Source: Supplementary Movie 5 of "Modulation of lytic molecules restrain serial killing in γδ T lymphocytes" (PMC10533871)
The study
The authors expand Vγ9Vδ2 T cells from human blood with zoledronate and IL-2, put them with tumour cells in microwell chips, and follow single cells by time-lapse to study how they attack.

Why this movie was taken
It gives examples of two classes of T cell contact with a target. Left, brightfield; right, fluorescence of the same hexagonal well (apparently the 80 µm wide type). Top row (a) is labelled committed contact, bottom row (b) uncommitted contact; these are the authors' classes, with a 6 min cut-off for a stable contact. The rows play one after the other, b from about 11 s. T cells are unlabelled (arrows at the start). Targets are A498 kidney carcinoma cells with a two-colour reporter, normally in the cytosol and not the nucleus: mCherry (red) can enter the nucleus after granzyme B cleavage, GFP (green) after caspase-8 cleavage. Widefield, 10x, one frame per 3 min; clock in h:min:s; playback is slowed in places. Days of expansion and HMBPP (TCR stimulus) treatment are not stated. No scale bar.

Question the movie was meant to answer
How does the T cell move and behave around the target in each class of contact, and what happens to the target?

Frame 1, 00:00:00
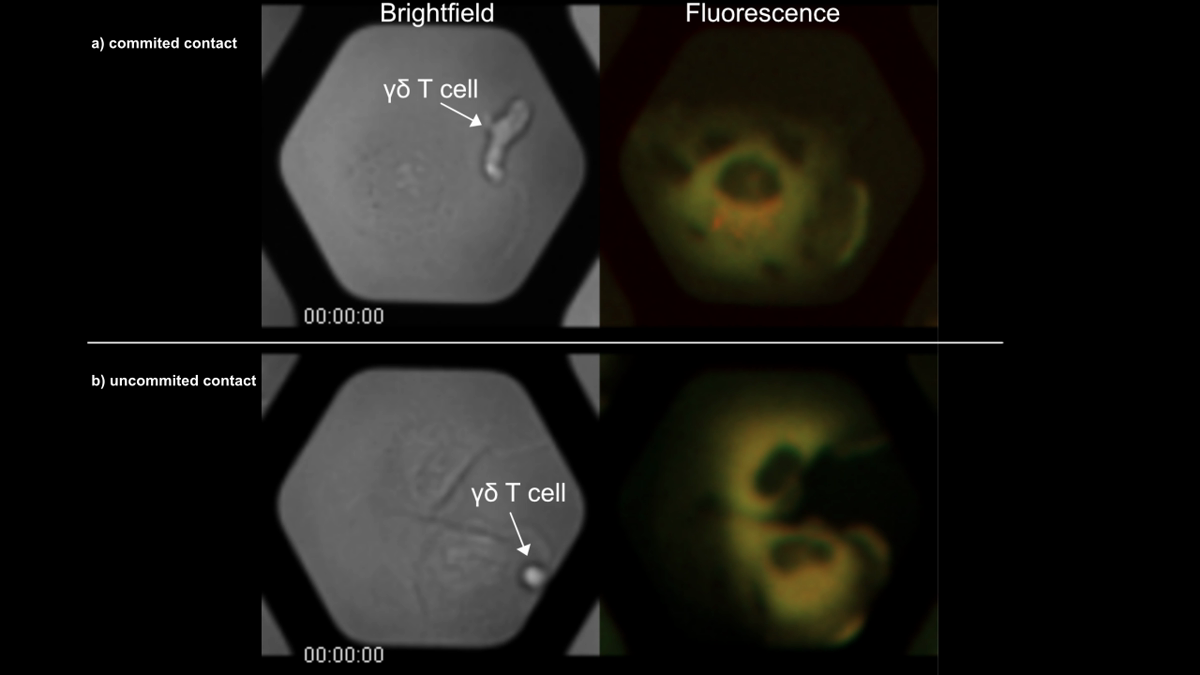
Vγ9Vδ2 T cells patrol surfaces and judge targets by touch. From other work, their TCR senses phosphoantigen-bound butyrophilins (BTN3A1 with BTN2A1), and receptors such as NKG2D add stress signals. If activation is strong enough, the T cell stops crawling, forms a synapse and kills by two routes: perforin lets granzyme B into the target cytosol, while FasL or TRAIL engage death receptors that activate caspase-8. The A498 reporter separates these routes, because cleavage frees mCherry (granzyme B) or GFP (caspase-8) to enter the nucleus. The movie asks whether a T cell that stays engages either route, compared with one that only touches and leaves.

At the start the targets look healthy. The single carcinoma cell in the committed well and the two in the uncommitted well lie flat and well spread, and their nuclei are dark against a cytosol holding both fluorophores, so neither protease has detectably cut the reporter. The mCherry-rich patches beside the nucleus in the first cell are probably reporter in vesicles or aggregates, not a death signal. The committed-well T cell is elongated, as a crawling lymphocyte is, near or over the target's thin margin; the other is compact and round beside the lower target, so probably not migrating at this moment. Brightfield alone cannot show whether either has already made contact.

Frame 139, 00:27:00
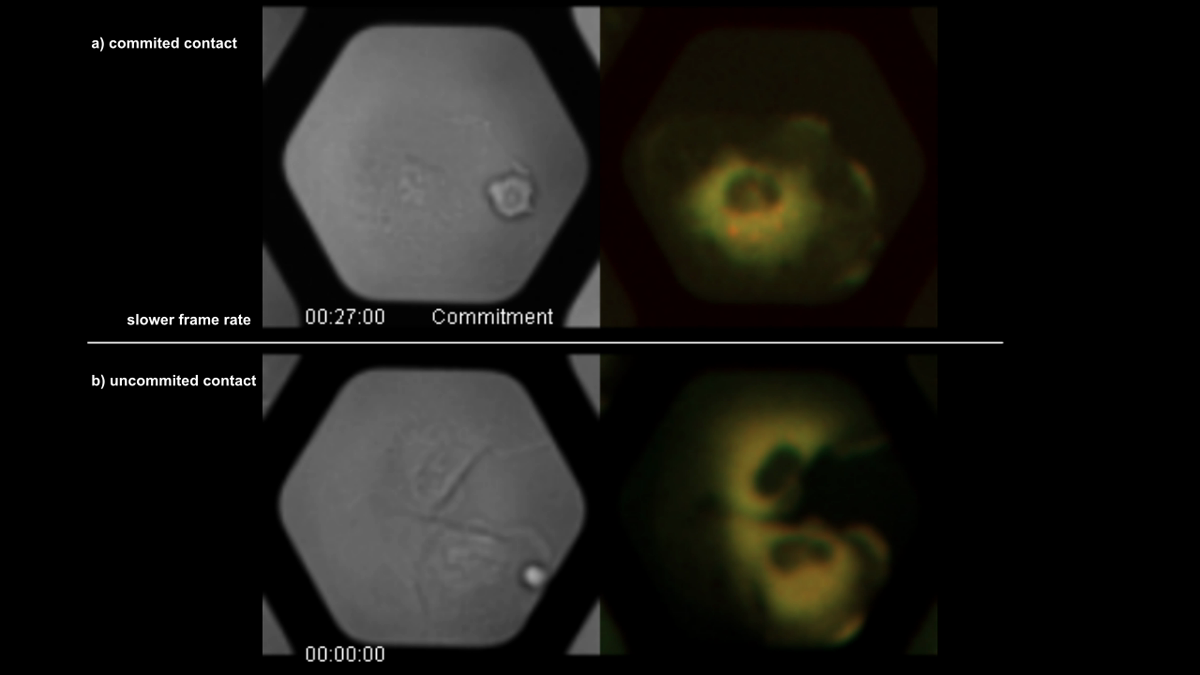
The T cell in the committed well switches from searching to staying. For about 18 min it crawls with changing lobes and processes, first away from the target's body and then back along its margin. By 21 min it has lost its elongated form; 24 min is where the authors mark commitment, and at 27 min it is broad and spiky, having moved only about 5 µm inward over the target's thin lamella. This fits the stop signal known from other T cells, in which TCR calcium signalling and integrin adhesion replace crawling polarity with spreading, probably an early synapse. Two frames cannot yet prove stability.

The carcinoma cell's edge is active: reporter-bright folds, probably ruffles, shift along it and at 24–27 min lie near the T cell. Reporter also concentrates around the nucleus, perhaps from early contraction. The nucleus, evenly dark to 24 min, brightens at 27 min from about 0.35 to 0.47 of the surrounding cytosol, equally in mCherry and GFP. Thicker cytosol above it would do this, as would cleavage of both reporters, so neither protease is singled out. The uncommitted well is held at time zero.

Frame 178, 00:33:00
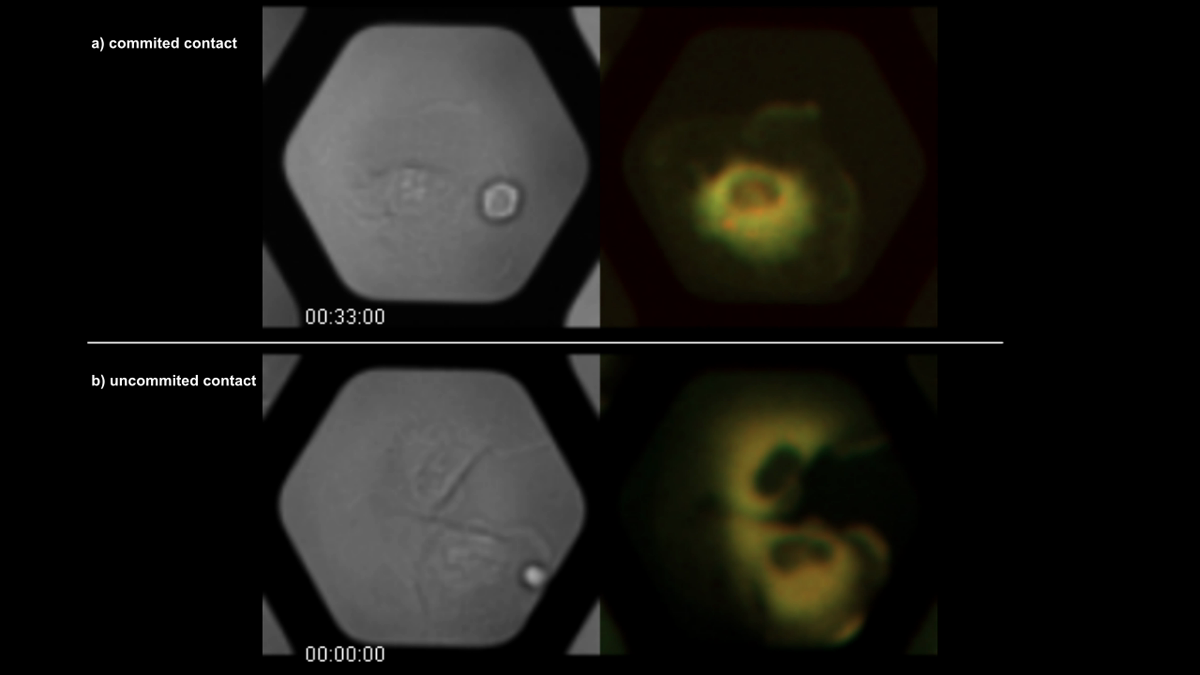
The T cell now holds its contact: about 9 min after the marked commitment it is still on the target's lamella, past the authors' 6 min cut-off. It pulls in its spikes, becomes compact and shifts only about 3 µm toward the nucleus. Its engaged face is hidden beneath it, so a synapse is still inferred. It may be creeping inward, or riding on the lamella, whose nearby edge also withdraws by several micrometres.

The carcinoma cell is contracting. Its ruffles near the T cell fade, the bright cytosol gathers more tightly around the nucleus, and folds appear there in brightfield, while the upper margin stays extended. This strengthens the earlier hint of contraction. Calcium entering through perforin pores could drive actomyosin tension this fast, but ordinary edge retraction is also possible.

The nucleus keeps filling in both fluorophores, to about 0.67 of the cytosol for mCherry and 0.61 for GFP. In the authors' own granzyme B example (their Movie 1) nuclear mCherry rises while GFP does not, so this shared rise, with only a slight mCherry lead, looks more like thickening cytosol or cleavage of both reporters than granzyme B alone. The uncommitted well is still held at time zero.

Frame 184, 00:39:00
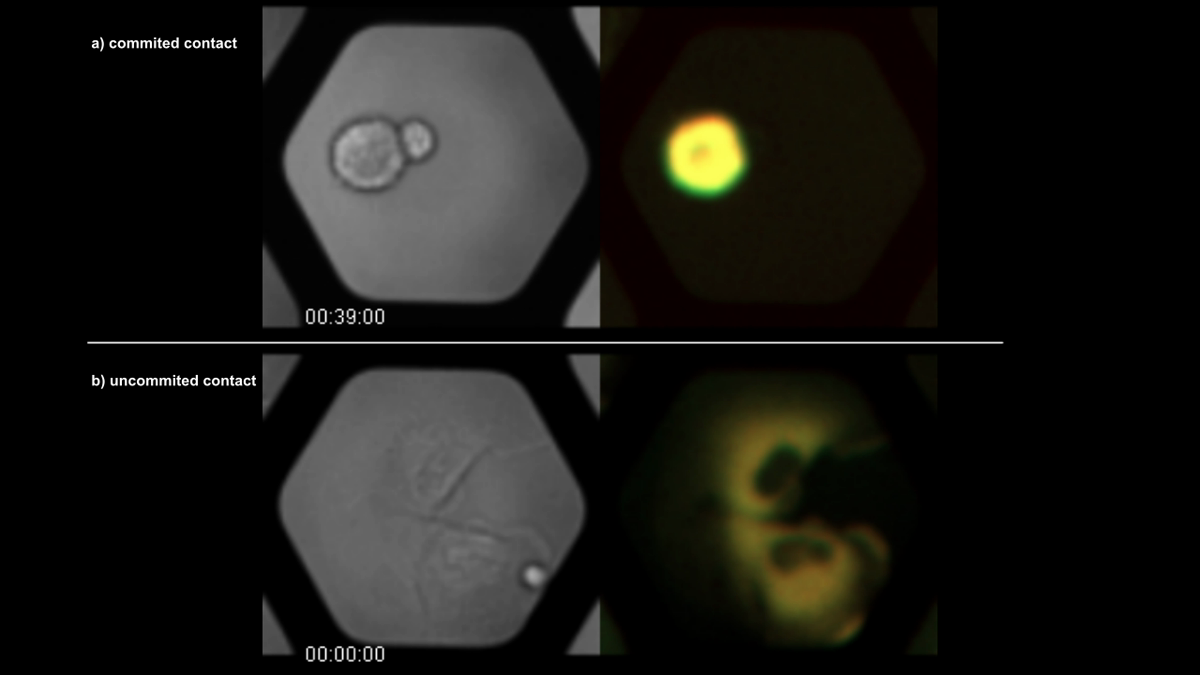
The committed target detaches and collapses into a ball about 15 min after the marked commitment, with the T cell still attached. To 36 min it only tightens slowly, its margins drawing in; by 39 min the whole lamella is gone and the cell is a sphere roughly 20 µm across. This makes ordinary edge retraction unlikely and suggests a lethal hit. Perforin-driven calcium influx and actomyosin contraction, with proteases cutting adhesions, could explain it; mitotic rounding is usually slower.

The T cell, the small unlabelled lobe beside the ball, has shifted nearly 30 µm. It was probably carried in as the lamella recoiled, so it held the target more firmly than the substrate, though fast crawling is possible.

Both fluorophores stay inside, so the membrane has not ruptured grossly. The brighter signal mostly reflects thicker cytosol, and with the nucleus nearly buried in saturated signal, neither protease can be read. The uncommitted well remains at time zero.

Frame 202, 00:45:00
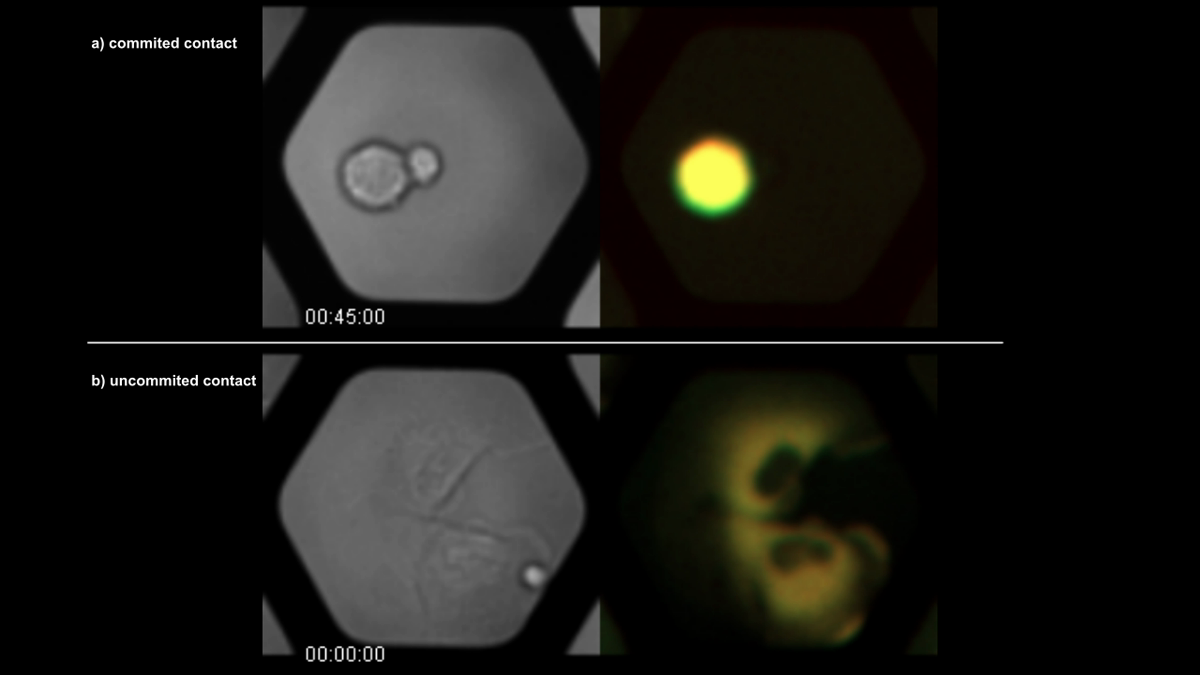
The T cell keeps its grip on the collapsed target, now about 21 min after the marked commitment. The two cells shift together, a few micrometres one way by 42 min and then roughly 9 µm back by 45 min, while the T cell stays on the same side of the ball. The target therefore seems barely anchored to the substrate, while the cell–cell bond, probably integrin-based, holds. Drift or T cell pulling could move the pair.

The carcinoma cell stays rounded, without respreading or dividing, and may have shrunk slightly, either by finishing its contraction or through early apoptotic water loss. It still retains both fluorophores, arguing against gross membrane rupture.

The last dim spot over the nucleus fills in by 42 min. Cleaved reporter entering the nucleus would do this, but so would saturated cytosol above it, so neither granzyme B nor caspase-8 activity can be assigned. The opposite mCherry and GFP rims are probably channel misalignment. The uncommitted well is still held at time zero.

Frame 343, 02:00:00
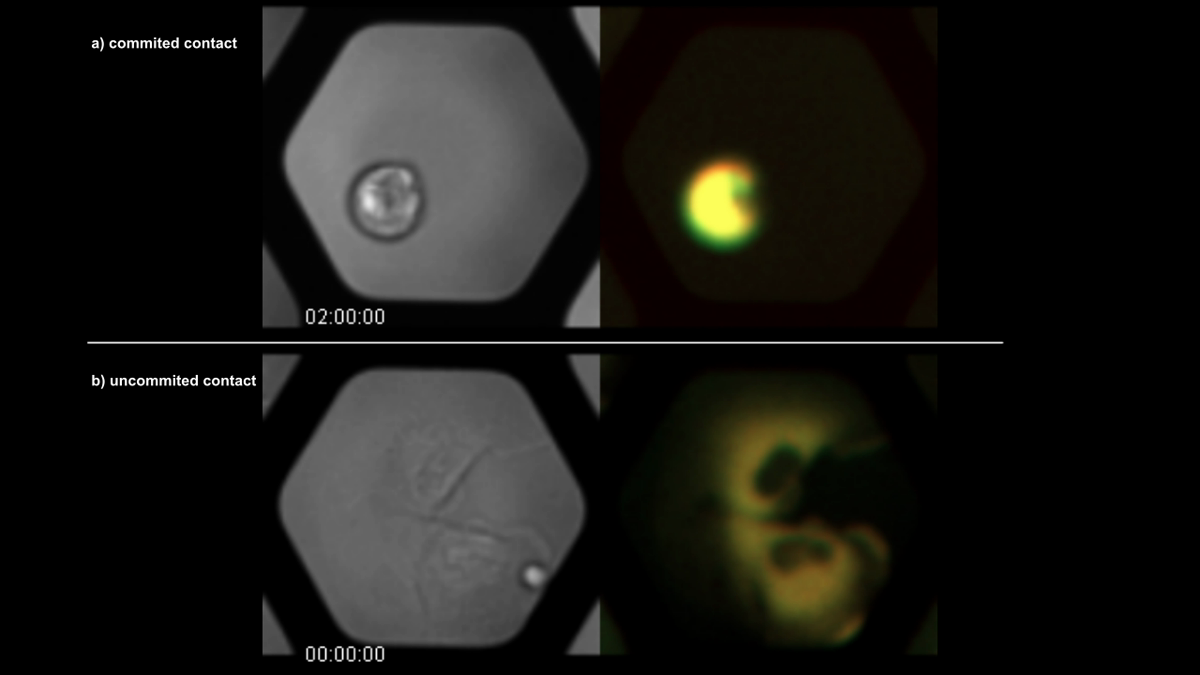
The T cell's contact changes in cycles before it settles in a pocket in the target, 96 min after the marked commitment. It starts as a separate lobe, and a shallow notch in the reporter marks its position at 1:15–1:24. By 1:27–1:30 it is drawn in until one outline almost encloses both cells, but the notch flattens; it bulges out again at 1:33–1:36, is tucked in at 1:39 and is a lobe again by 1:42–1:48. Only then does the notch deepen steadily, to about 2 µm at 2:00, inside one outline. A T cell merely lying above or below would probably leave less of a gap, so it probably displaces cytosol. It may be pushing in with actin, or the target's cortex may be folding around it, as in cell-in-cell uptake; full enclosure is not shown.

The target's whole surface roughens at 1:09–1:18, suggesting blebbing, possibly apoptotic. At 1:33–1:36 beads cluster mainly at the T cell's end and could be blebs of either cell. Faint reporter there could be blebs, a wrapping edge, or material taken by the T cell.

Strong retention of both fluorophores still argues against gross lysis. Saturation still hides the nucleus, so neither protease can be assigned and death remains unproven. The uncommitted well is still held at time zero.

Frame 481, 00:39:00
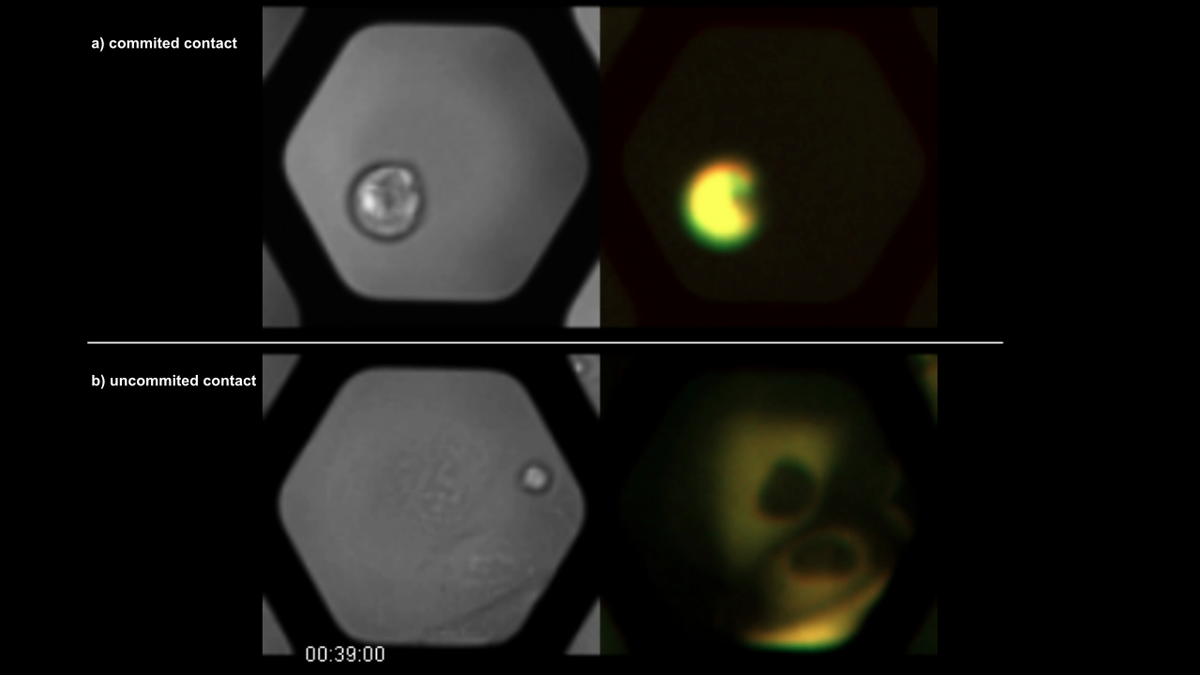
The T cell in the uncommitted well keeps travelling instead of anchoring. It elongates briefly at 3 min, so its round start was only a pause, then creeps from the lower target's outer margin along the well edge, becoming compact again. It moves roughly 25 µm in all, about half of it in the last 12 min. Thin lamella may still lie under it, so it could be touching target along the way, but it never spreads as the committed cell did. Its TCR and integrin signals probably stay below the stop threshold.

The carcinoma cells stay spread and rearrange. The upper cell's folds smooth out and its nucleus looks broader, suggesting flattening. The lower cell's cytosol or a folded margin piles against the well wall, brightest at 27 min and thinner by 39 min. This reversible change looks like ordinary edge motility, not collapse. Both nuclei remain dark, so neither granzyme B nor caspase-8 cleavage is detectable. The committed well is now held at 2 h.

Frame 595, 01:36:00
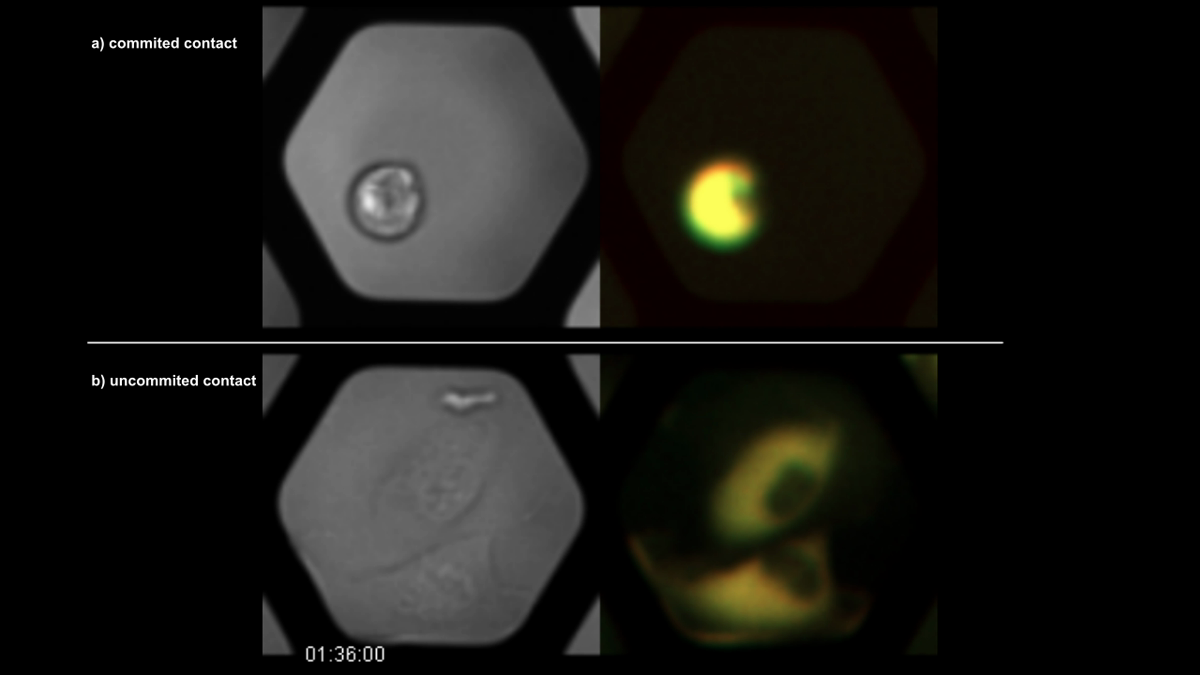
The uncommitted T cell probes locally, then moves on. Until about 1:15 it stays within roughly 8 µm, turning and alternating between elongated and multi-lobed shapes. It then crawls along the upper target's outer margin, covering about 30 µm in 21 min and ending stretched near the upper wall. Faint reporter-bearing lamella reaches this region, so contact is likely. The T cell lingers longer than 6 min but never settles into a broad, stable footprint. Receptor signalling was probably too weak to override motility, though adhesion cannot be seen.

Both carcinoma cells remodel without collapsing. The lower cell loses its fold by 57 min, then extends a lamella along the opposite wall, suggesting it has repolarised, away from the T cell's side. The upper cell's thick cytosol narrows and lengthens around its nucleus, unlike the committed target's rounding. Both nuclei remain darker than the cytosol, so neither granzyme B nor caspase-8 cleavage is detectable. The committed well is still held at 2 h.

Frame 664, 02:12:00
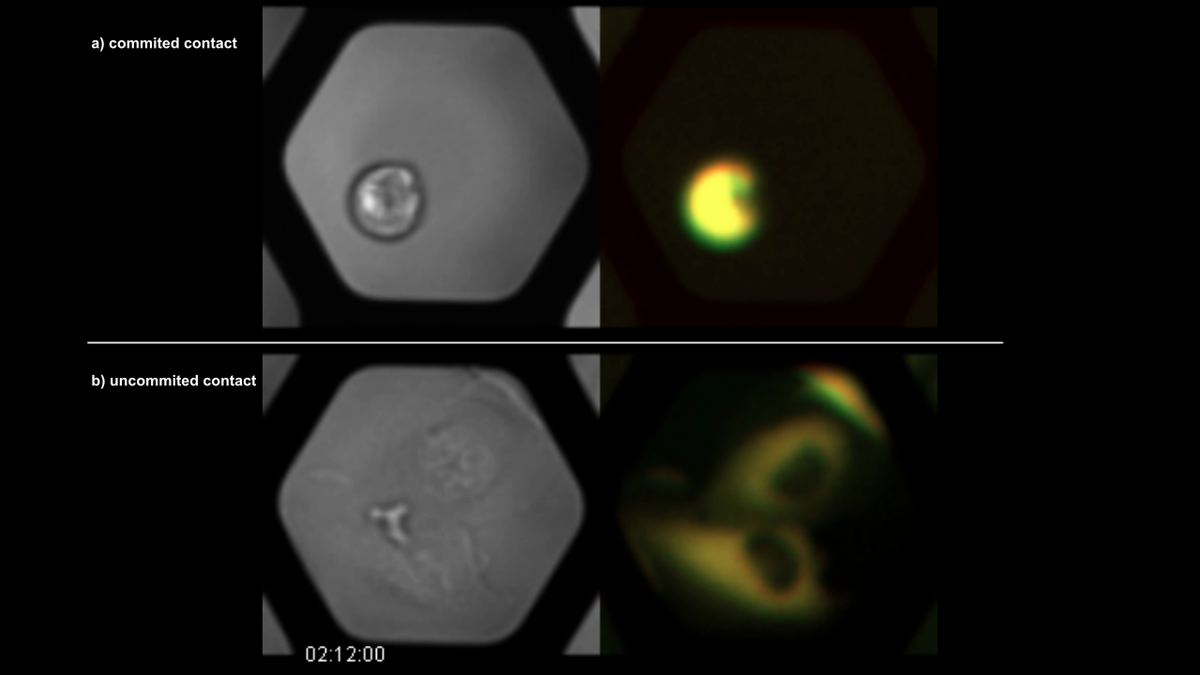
The uncommitted T cell alternates fast crawling with short stops, sampling target without anchoring. It skirts the upper target's periphery at about 3 µm/min, pauses from 1:54 to 2:00 beside the lower target's wall-side margin, then cuts inward between the two carcinoma cells. It covers about 80 µm in all. From 2:06 to 2:12 it barely moves, probably touching one or both targets, but still projects forked processes. This looks like renewed probing, with receptor signals so far too weak or brief to suppress motility; whether it will stay is unresolved.

The lower target's wall-side fold starts to brighten at 1:42, before the T cell reaches it, peaks at 1:54–1:57 while the T cell is nearby, and shrinks abruptly by 2:00. Because it starts before the T cell arrives, it is probably the target's own edge cycling, though touch could have influenced its end. By 2:12 the upper target's central cytosol has dimmed while reporter gathers at the far wall, perhaps its folded margin. Both targets stay spread with dark nuclei, so neither granzyme B nor caspase-8 cleavage is detectable. The committed well remains held at 2 h.

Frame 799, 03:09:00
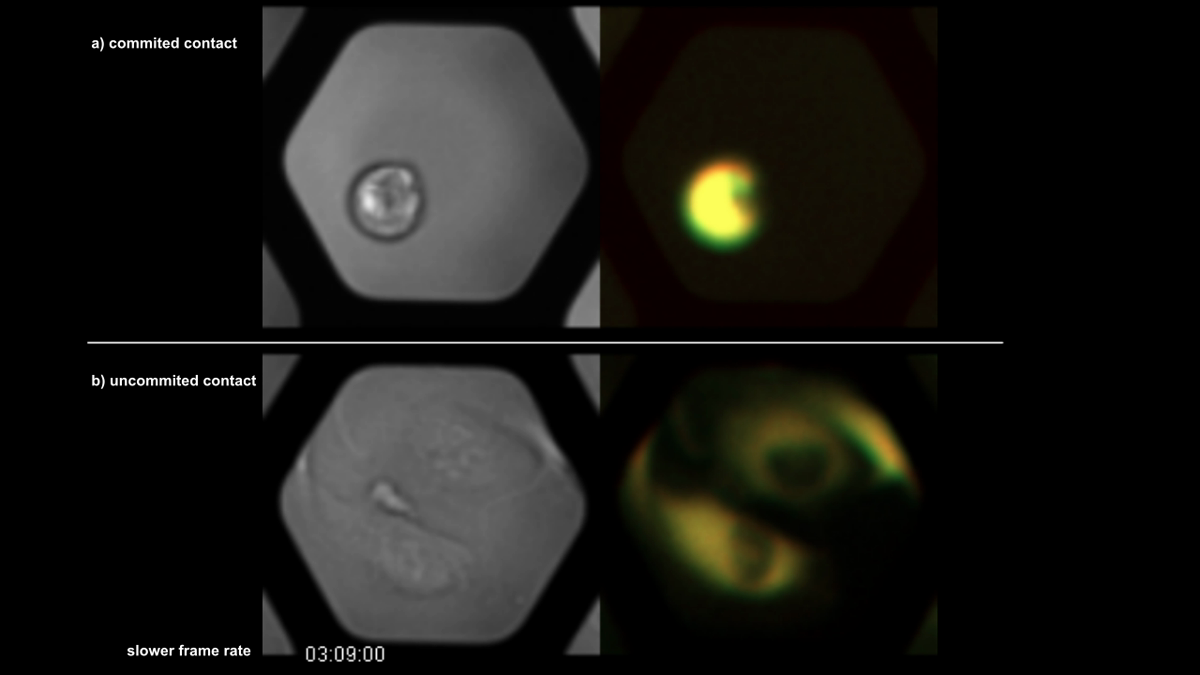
The T cell resumes crawling, which settles the earlier stop as probing rather than commitment. It crosses the gap between the targets at up to about 7 µm/min and by 2:24 reaches the upper carcinoma cell's outer end, roughly 45 µm away. There it makes a loop of about 35 µm along that cell's margin by 2:33, always elongated, then follows the well edge and turns back inward. From about 3:00 it shifts only 14 µm along the lower target's margin, ending at 3:09 within about 10 µm of its 2:12 position after roughly 170 µm of travel. This revisiting suggests no target signal had held it until then. The new contact already lasts about 9 min, but the T cell still slides and changes shape.

Both carcinoma cells continue redistributing cytosol. The upper cell gathers it around the nucleus, then thins as a wall-side fold travels along its margin; the lower cell's wall fold repeatedly comes and goes. By 3:09 the lower nucleus contrasts slightly less with its thickened cytosol, but overlying reporter could explain this, so neither granzyme B nor caspase-8 cleavage can be claimed. The committed well remains held at 2 h.

